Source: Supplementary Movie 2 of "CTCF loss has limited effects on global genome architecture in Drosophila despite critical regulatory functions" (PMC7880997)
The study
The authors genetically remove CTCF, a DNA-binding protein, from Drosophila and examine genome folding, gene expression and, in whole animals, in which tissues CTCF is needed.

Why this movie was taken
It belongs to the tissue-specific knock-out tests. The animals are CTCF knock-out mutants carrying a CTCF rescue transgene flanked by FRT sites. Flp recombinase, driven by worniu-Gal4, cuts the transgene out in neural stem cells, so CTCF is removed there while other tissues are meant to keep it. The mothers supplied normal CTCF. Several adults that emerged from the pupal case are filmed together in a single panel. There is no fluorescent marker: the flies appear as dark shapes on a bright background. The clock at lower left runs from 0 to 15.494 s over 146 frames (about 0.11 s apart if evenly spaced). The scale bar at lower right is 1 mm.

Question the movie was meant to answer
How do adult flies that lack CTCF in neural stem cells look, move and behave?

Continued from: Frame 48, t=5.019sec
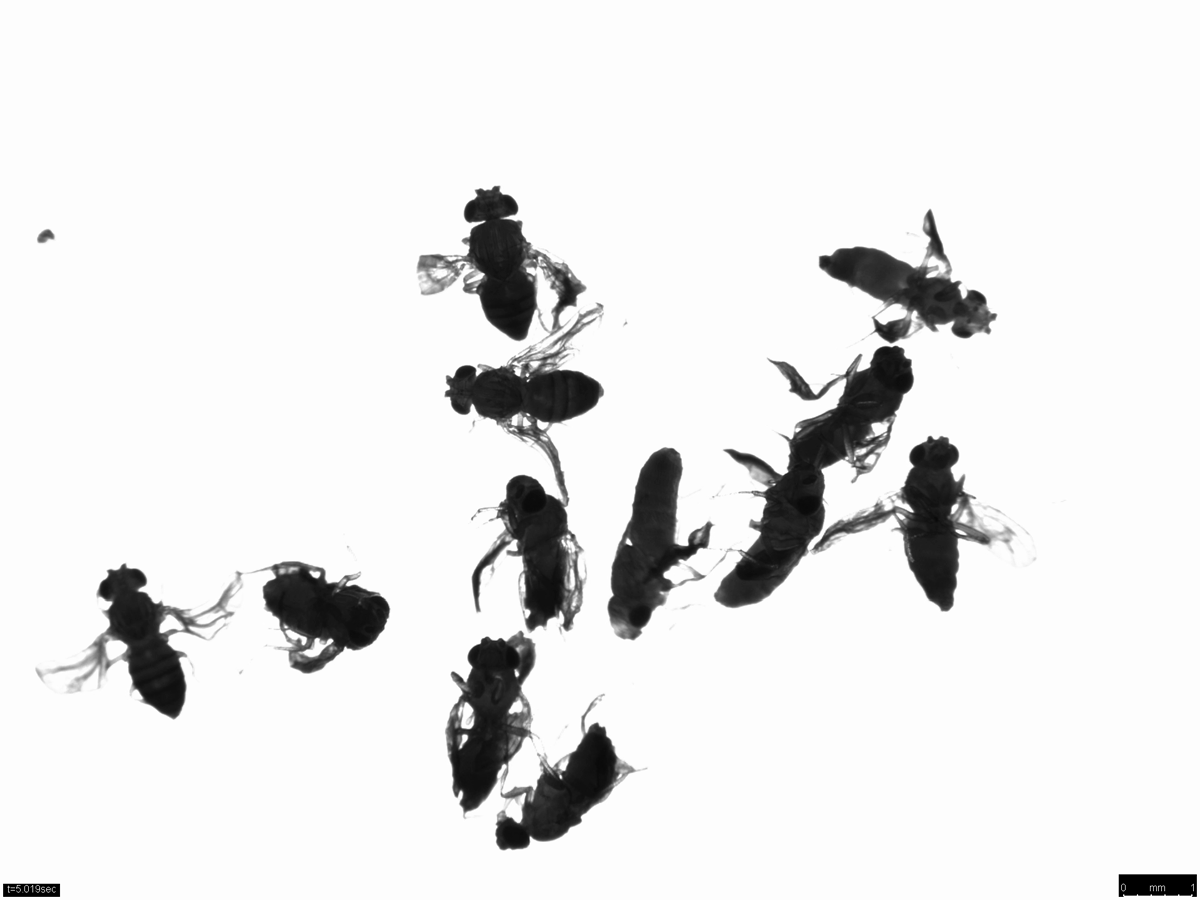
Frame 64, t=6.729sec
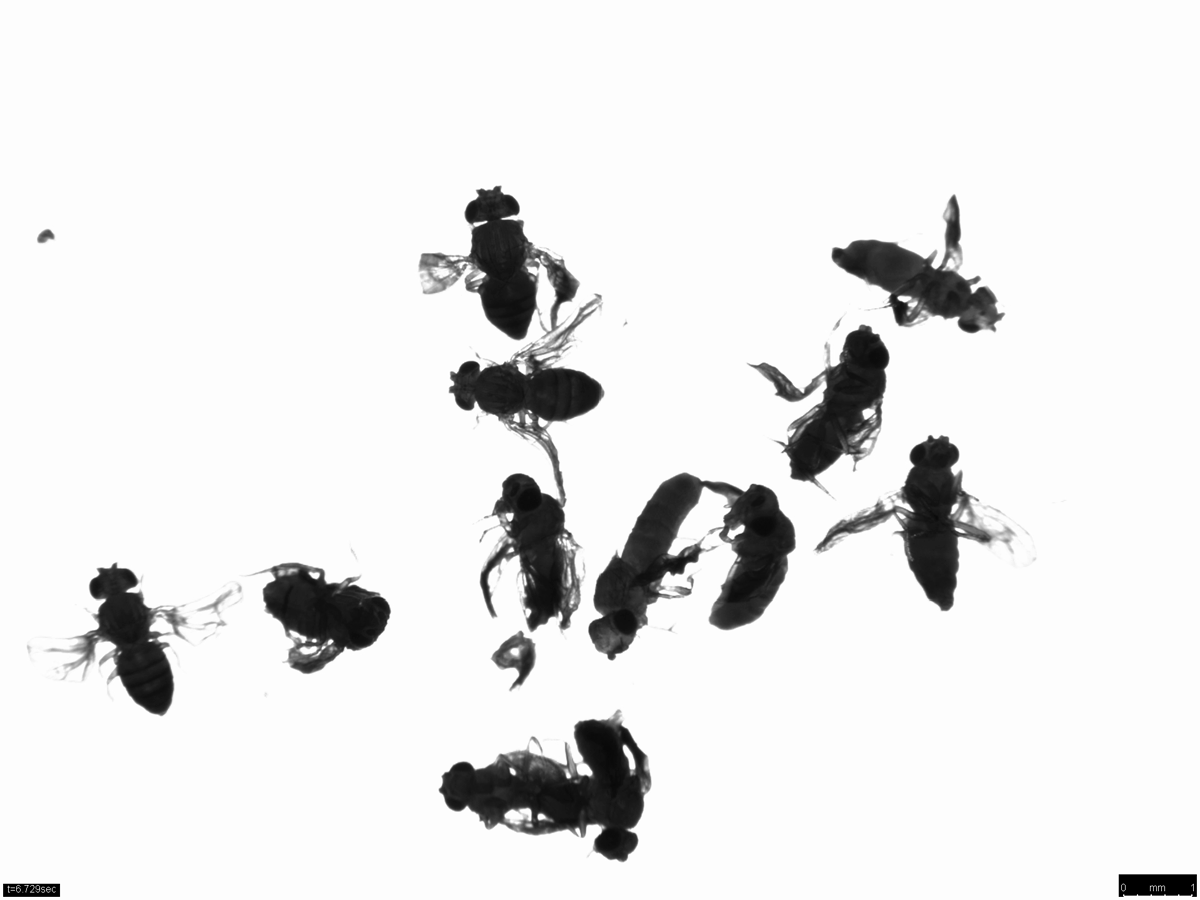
The lower fallen pair produces the largest movement, but force is again spent on the neighbour rather than on righting. Legs first bridge the gap. In the middle of the interval the left fly swings away from the fly above it, and the two bodies close until its abdomen presses against its neighbour. It has turned by roughly 90 degrees over about a second, while the neighbour also rotates. Leg flexion or entanglement probably couples them. The left fly ends on its back with its legs still over its belly, so sustained torque is not organised into a righting sequence. As it leaves, the loose curled fragment stays behind, attached to no fly; it may be shed pupal cuticle or a piece of wing.

In the central pair, the partner bends sharply in the last 0.3 s, its head parting from the third fly's abdomen. A trunk flexion or sudden release fits.

The far-left fly steps forward another 0.3 mm at the start, then slips slowly backward by about as much over the next 1.5 s. It stays upright but makes no net progress, so its drive comes in short bouts. The walker and rightmost fly stay nearly still.

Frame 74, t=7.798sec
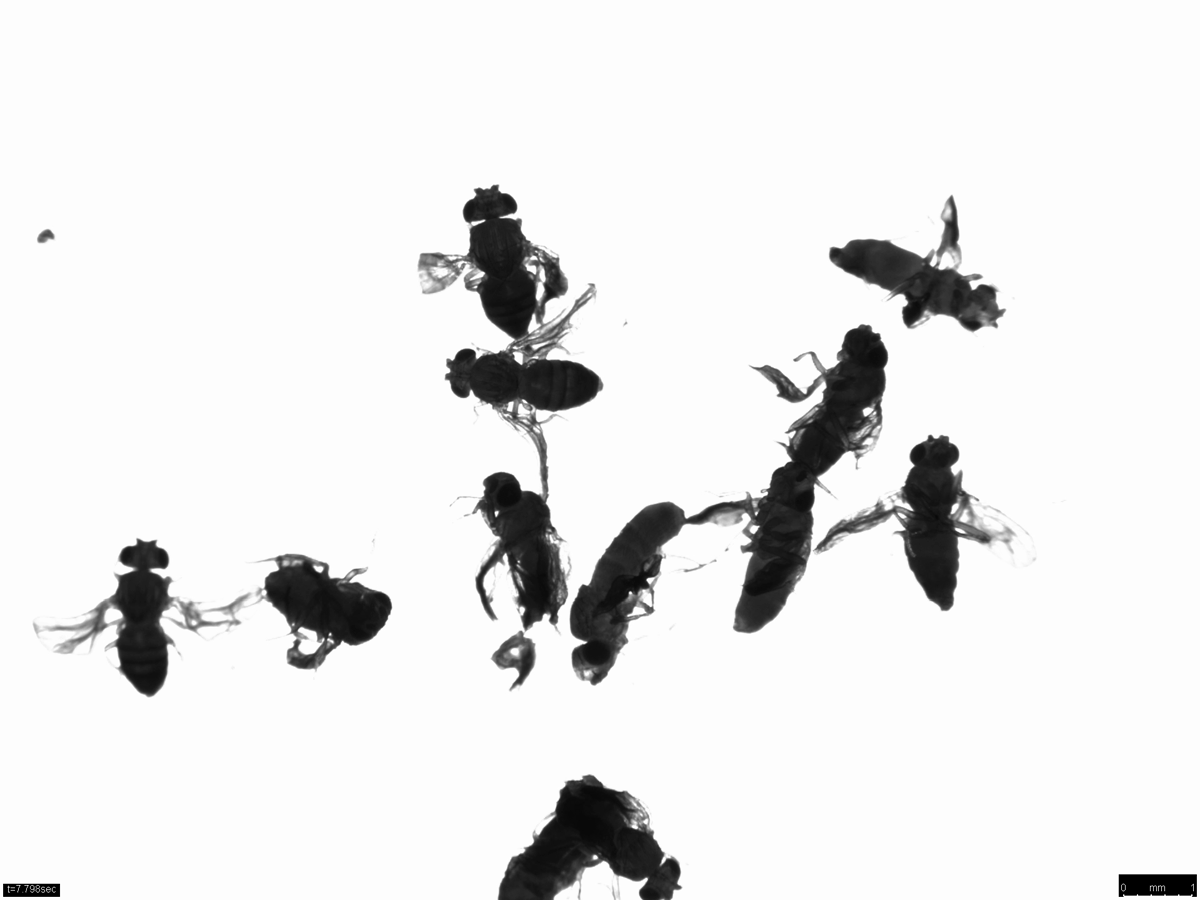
The lower fallen pair converts a burst of force into displacement, not recovery. Within about 0.2 s the two flies, still coupled, shift roughly 1 mm away from the group, then mostly writhe in place and end arched against each other. A leg kick or release of entangled limbs could produce this; a coordinated jump seems less likely. Both are now partly outside the view, so whether either has righted can no longer be judged.

The bent partner of the central fly straightens equally fast, and its head again meets the third fly's abdomen. This rapid reversal fits a brief trunk flexion, though recoil is possible because a crumpled appendage, probably its wing, still spans to the central fly's abdomen tip.

The far-left fly's stall was only a pause: it turns right by roughly 15–20 degrees, mainly mid-interval, then advances, netting about 0.4 mm. Its locomotor circuits probably engage intermittently. The third fly flexes a foreleg without leaving, while the walker and rightmost fly barely move.

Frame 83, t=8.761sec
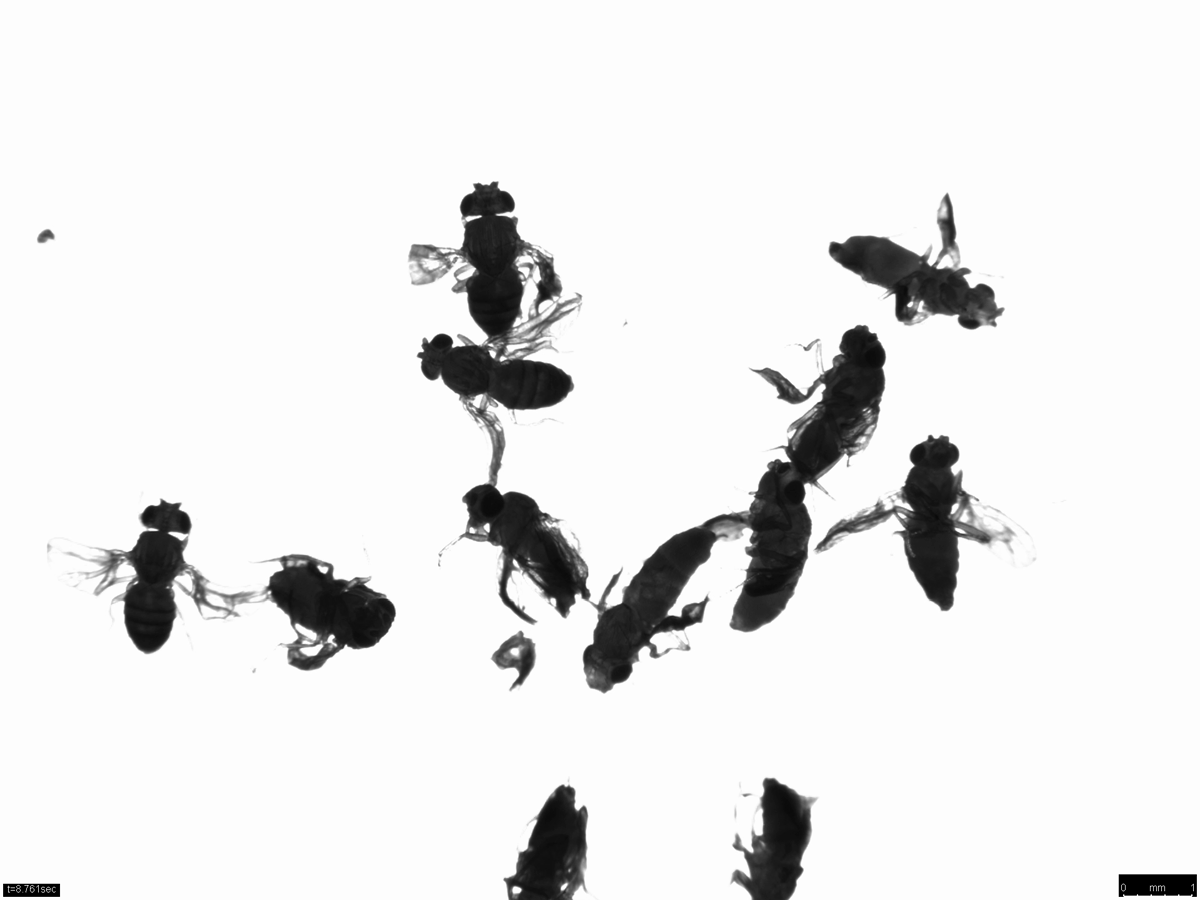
Separation finally frees the lower fallen pair. They stay locked for most of the interval, then part, and within about 0.2 s lie roughly 3 mm apart, one blurred by its speed. Such a rapid throw fits a leg kick or release of strained, entangled limbs, neither evidence of coordinated locomotion. Both are still partly outside the view, so righting cannot be scored.

The walker's pause ends: it advances head-first by about 0.4 mm, its trailing wing bending against the fly below, which also turns. Its leg circuits can evidently re-engage, though only weakly. The far-left fly likewise moves about 0.5 mm, mainly in the first 0.2 s, then nearly stops. In both, intermittent locomotor drive seems more likely than a lost ability to step.

The central fly rolls late until appendages show on both sides of its thorax, then swings by roughly 20 degrees. This may be partial righting, but its abdomen tip still touches its partner's appendage, so pulling may contribute. The rightmost fly remains still.

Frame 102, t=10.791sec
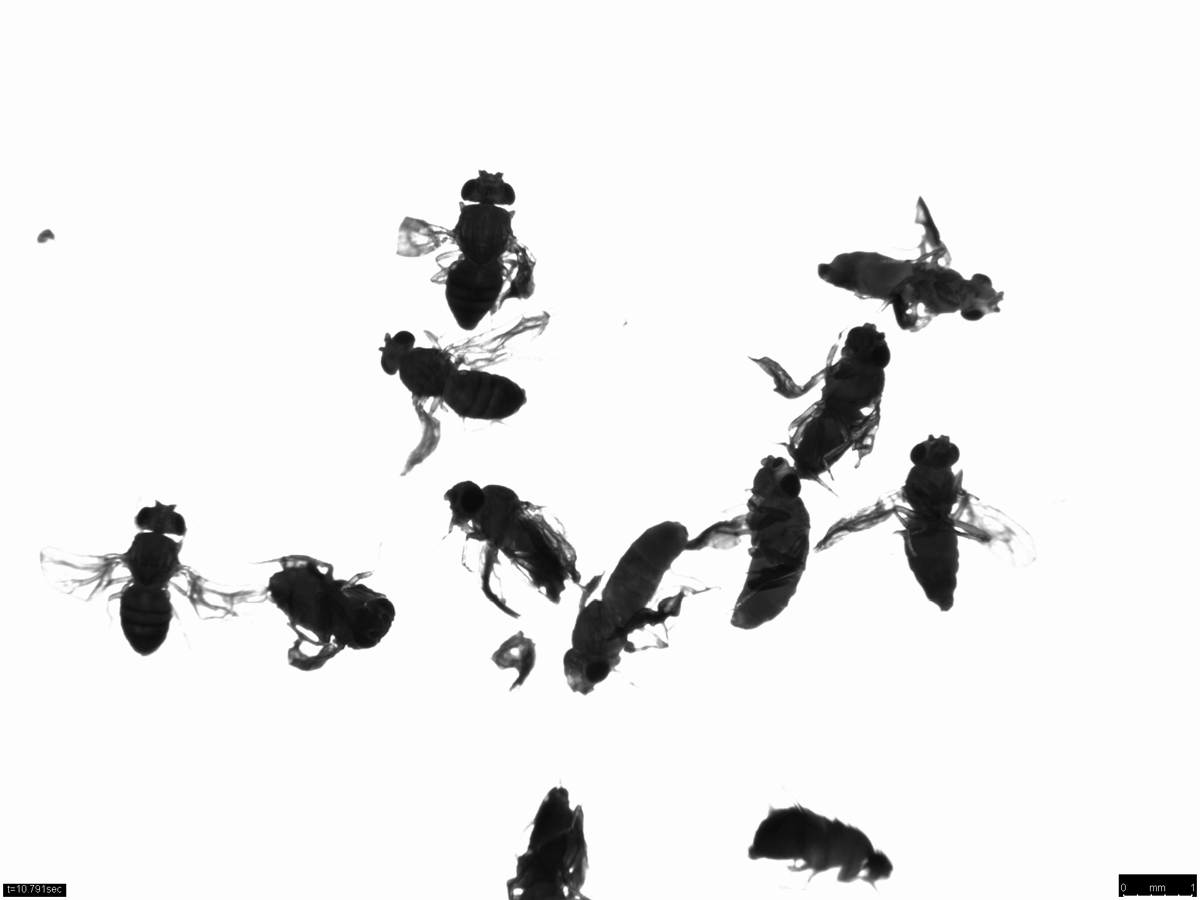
Righting now fails even without entanglement. The lower right fly, isolated since the throw, flexes and swings its body round by roughly 75 degrees, with one reversal late on, yet ends in side profile with its legs extended sideways. In other work, healthy flies right themselves by bringing both hind legs forward until they grip the substrate, then lifting and tilting the body (PMC6710004). No such sequence appears here in two seconds of free effort, which points to a problem beyond neighbours' interference. Weak legs, poor central use of contact signals, a slippery surface or residual anaesthesia remain possible. Its former partner, partly out of view, is nearly still.

The walker pivots right, pulling its trailing wing off the fly below, then stays almost in place for about a second. It turns back and covers roughly 0.5 mm in the last 0.3 s. Pausing while free of that contact favours intermittent locomotor drive, although the upright fly lying against its flank may have held it back; that fly shifts slightly as the walker leaves.

The central fly rocks by roughly 20 degrees and still shows one eye in profile, so its apparent partial righting was not completed.

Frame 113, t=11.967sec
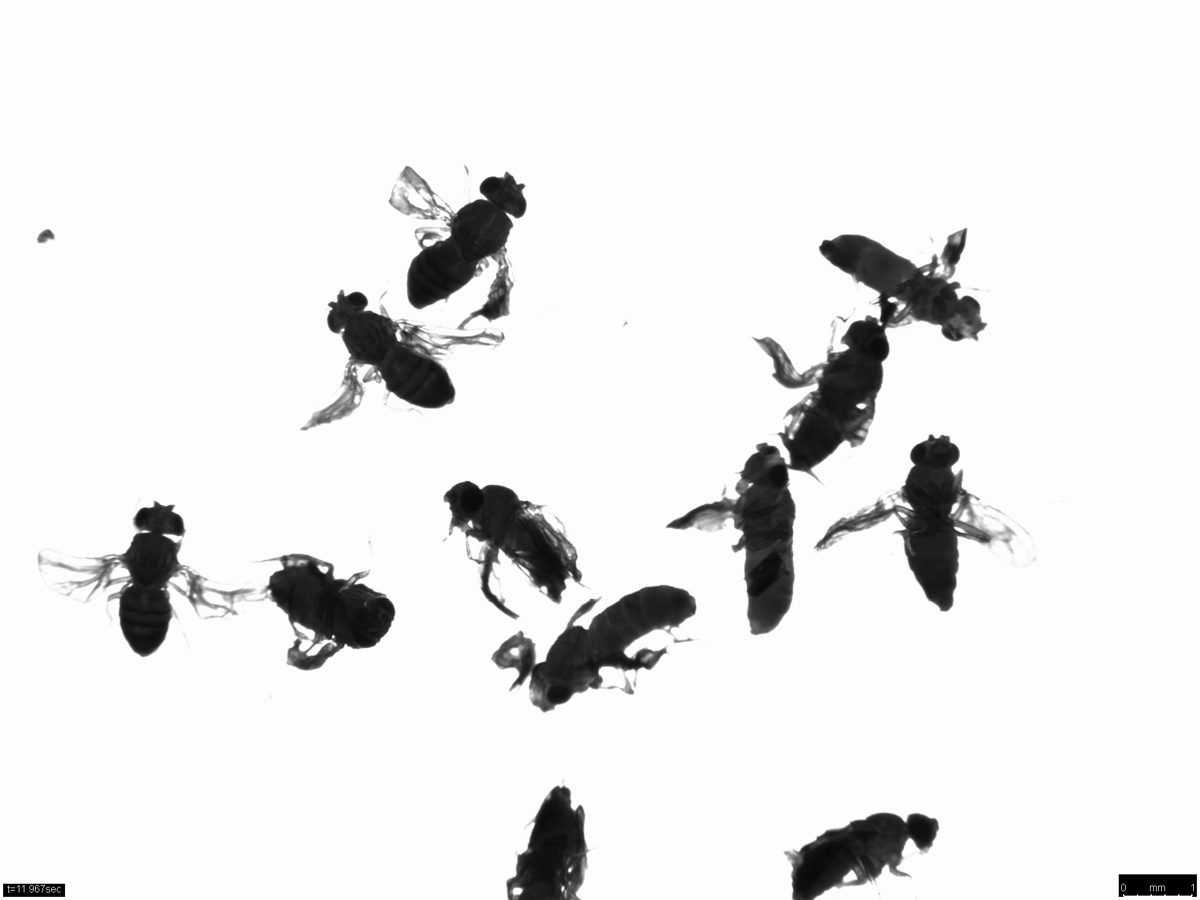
The walker re-engages its leg circuits again: it travels head-first by roughly 0.9 mm in 1.2 s while turning right, slow even for a fly with an unobstructed path. Its trailing wing meets the crumpled wing of the upright fly beside it for most of the interval, and both wings bend before nearly parting at the end. That neighbour turns right by about 30 degrees, mostly in the first 0.4 s, then stops. Wing deformity therefore probably adds drag, so speed alone cannot measure neural drive.

The isolated fallen fly swings its head end by roughly 30 degrees within 0.2 s, then mainly moves its legs and remains in profile. A third second without recovery strengthens the case for failed righting.

The central fly's abdomen loses contact with its partner's wing early, yet keeps swinging, about 25 degrees overall, without getting upright. The partner's pull is thus not needed for this motion, which is probably the central fly's own trunk or leg effort. The far-left and rightmost flies hardly move.

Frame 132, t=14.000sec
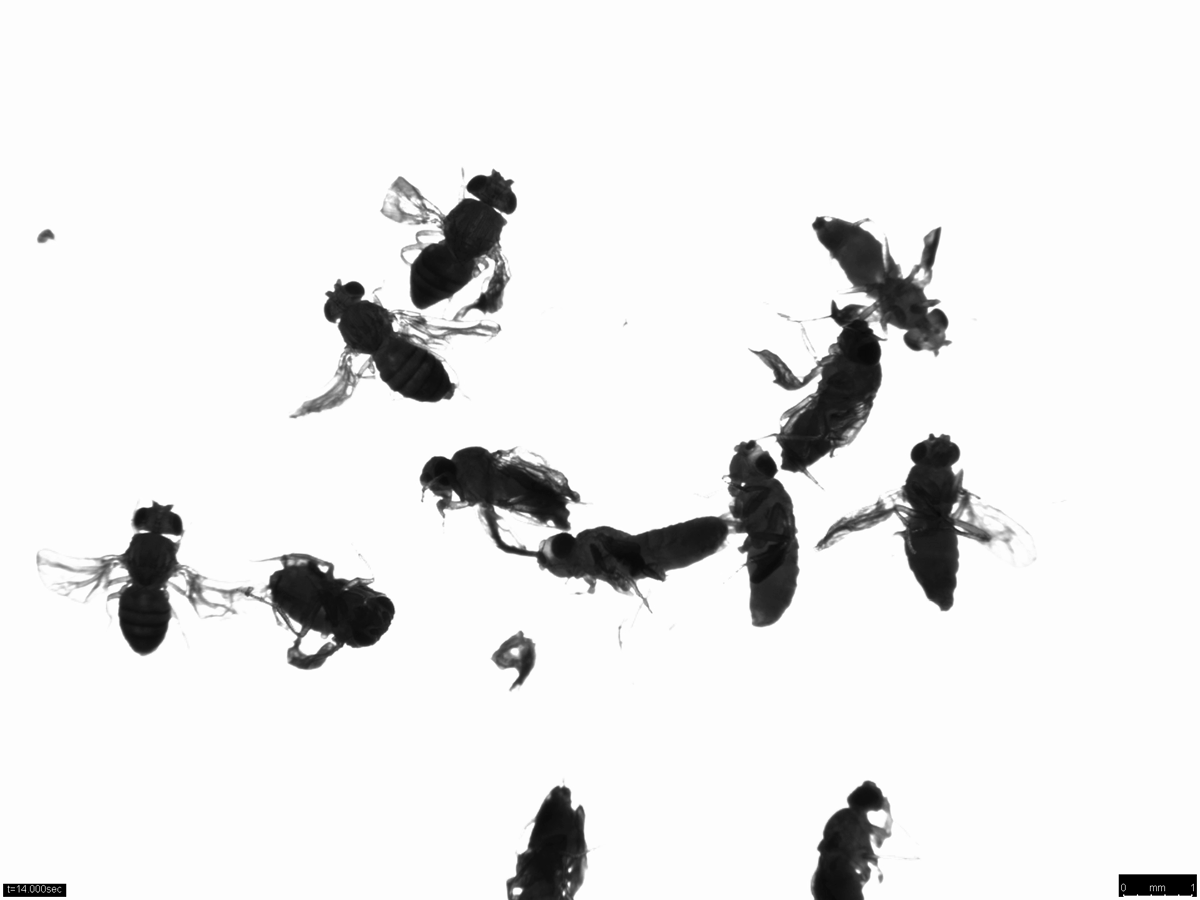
The central fly now produces its largest displacement, but it moves sideways rather than walking or righting. Its trunk bends and sways for about the first second, with its thoracic back partly up. Its head end then swings roughly 0.7 mm while the abdomen tip stays nearly fixed. In the last 0.3 s it rolls farther onto its side, its legs coming into view, and the whole body shifts about 1 mm more, leaving the loose fragment behind. It therefore ends less upright than it began. Leg thrust probably contributes, but the fly above extends a dark, leg-like appendage to its head, and that fly shifts and rotates in the same final burst, so pulling through this contact is equally plausible.

The isolated fallen fly gives a cleaner test. It rotates by roughly 45 degrees, mostly in the last 0.6 s, yet remains in profile. About five seconds apart from its neighbours has not brought recovery, which strengthens the case for impaired righting, although residual anaesthesia is not excluded.

The fallen fly farthest up on the right also pivots by about 25 degrees without standing. The walker nearly stops, again suggesting intermittent locomotor drive, while the far-left and rightmost flies stay still.

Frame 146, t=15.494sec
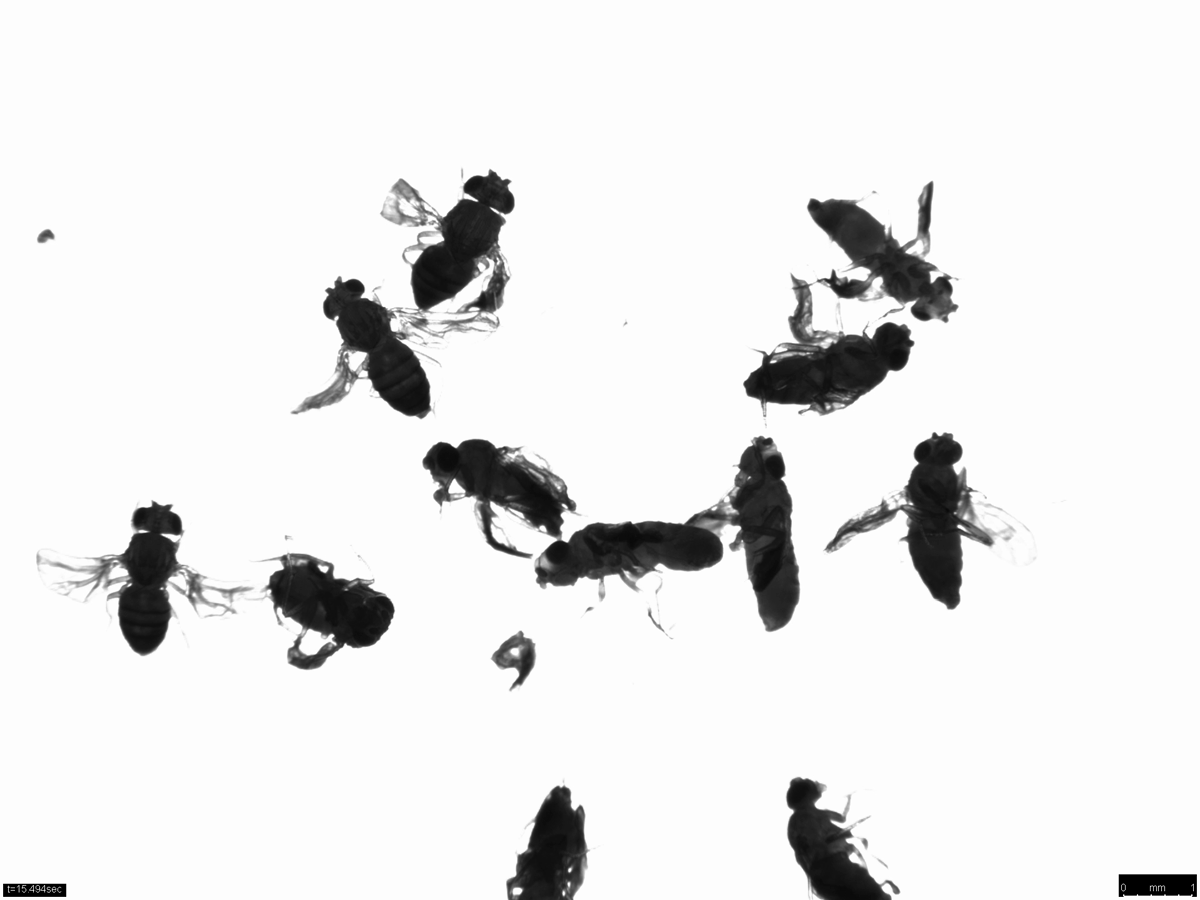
The flies finish as they began, with working muscle but poor control over posture. The isolated fallen fly swings its head end by about 0.8 mm, rotating roughly 55 degrees in steps, yet its legs still extend sideways and it remains in profile. Over six seconds free of neighbours, it has not righted itself.

The third fly, whose abdomen the partner's head had touched, pivots back and forth, then turns almost 50 degrees overall, more than half of it in the last 0.2 s. It breaks that contact but stays down; its legs still reach the fly above, so its own thrust and pulling cannot be separated. The central fly kicks its legs and straightens its abdomen without standing.

Of the two upright flies near the top, one only swings its abdomen and neither walks; the far-left and rightmost flies barely move. No crumpled wing has opened. Impaired neural control of righting, walking and wing expansion probably links these traits, but without control flies, residual anaesthesia and recent emergence remain possible contributors.

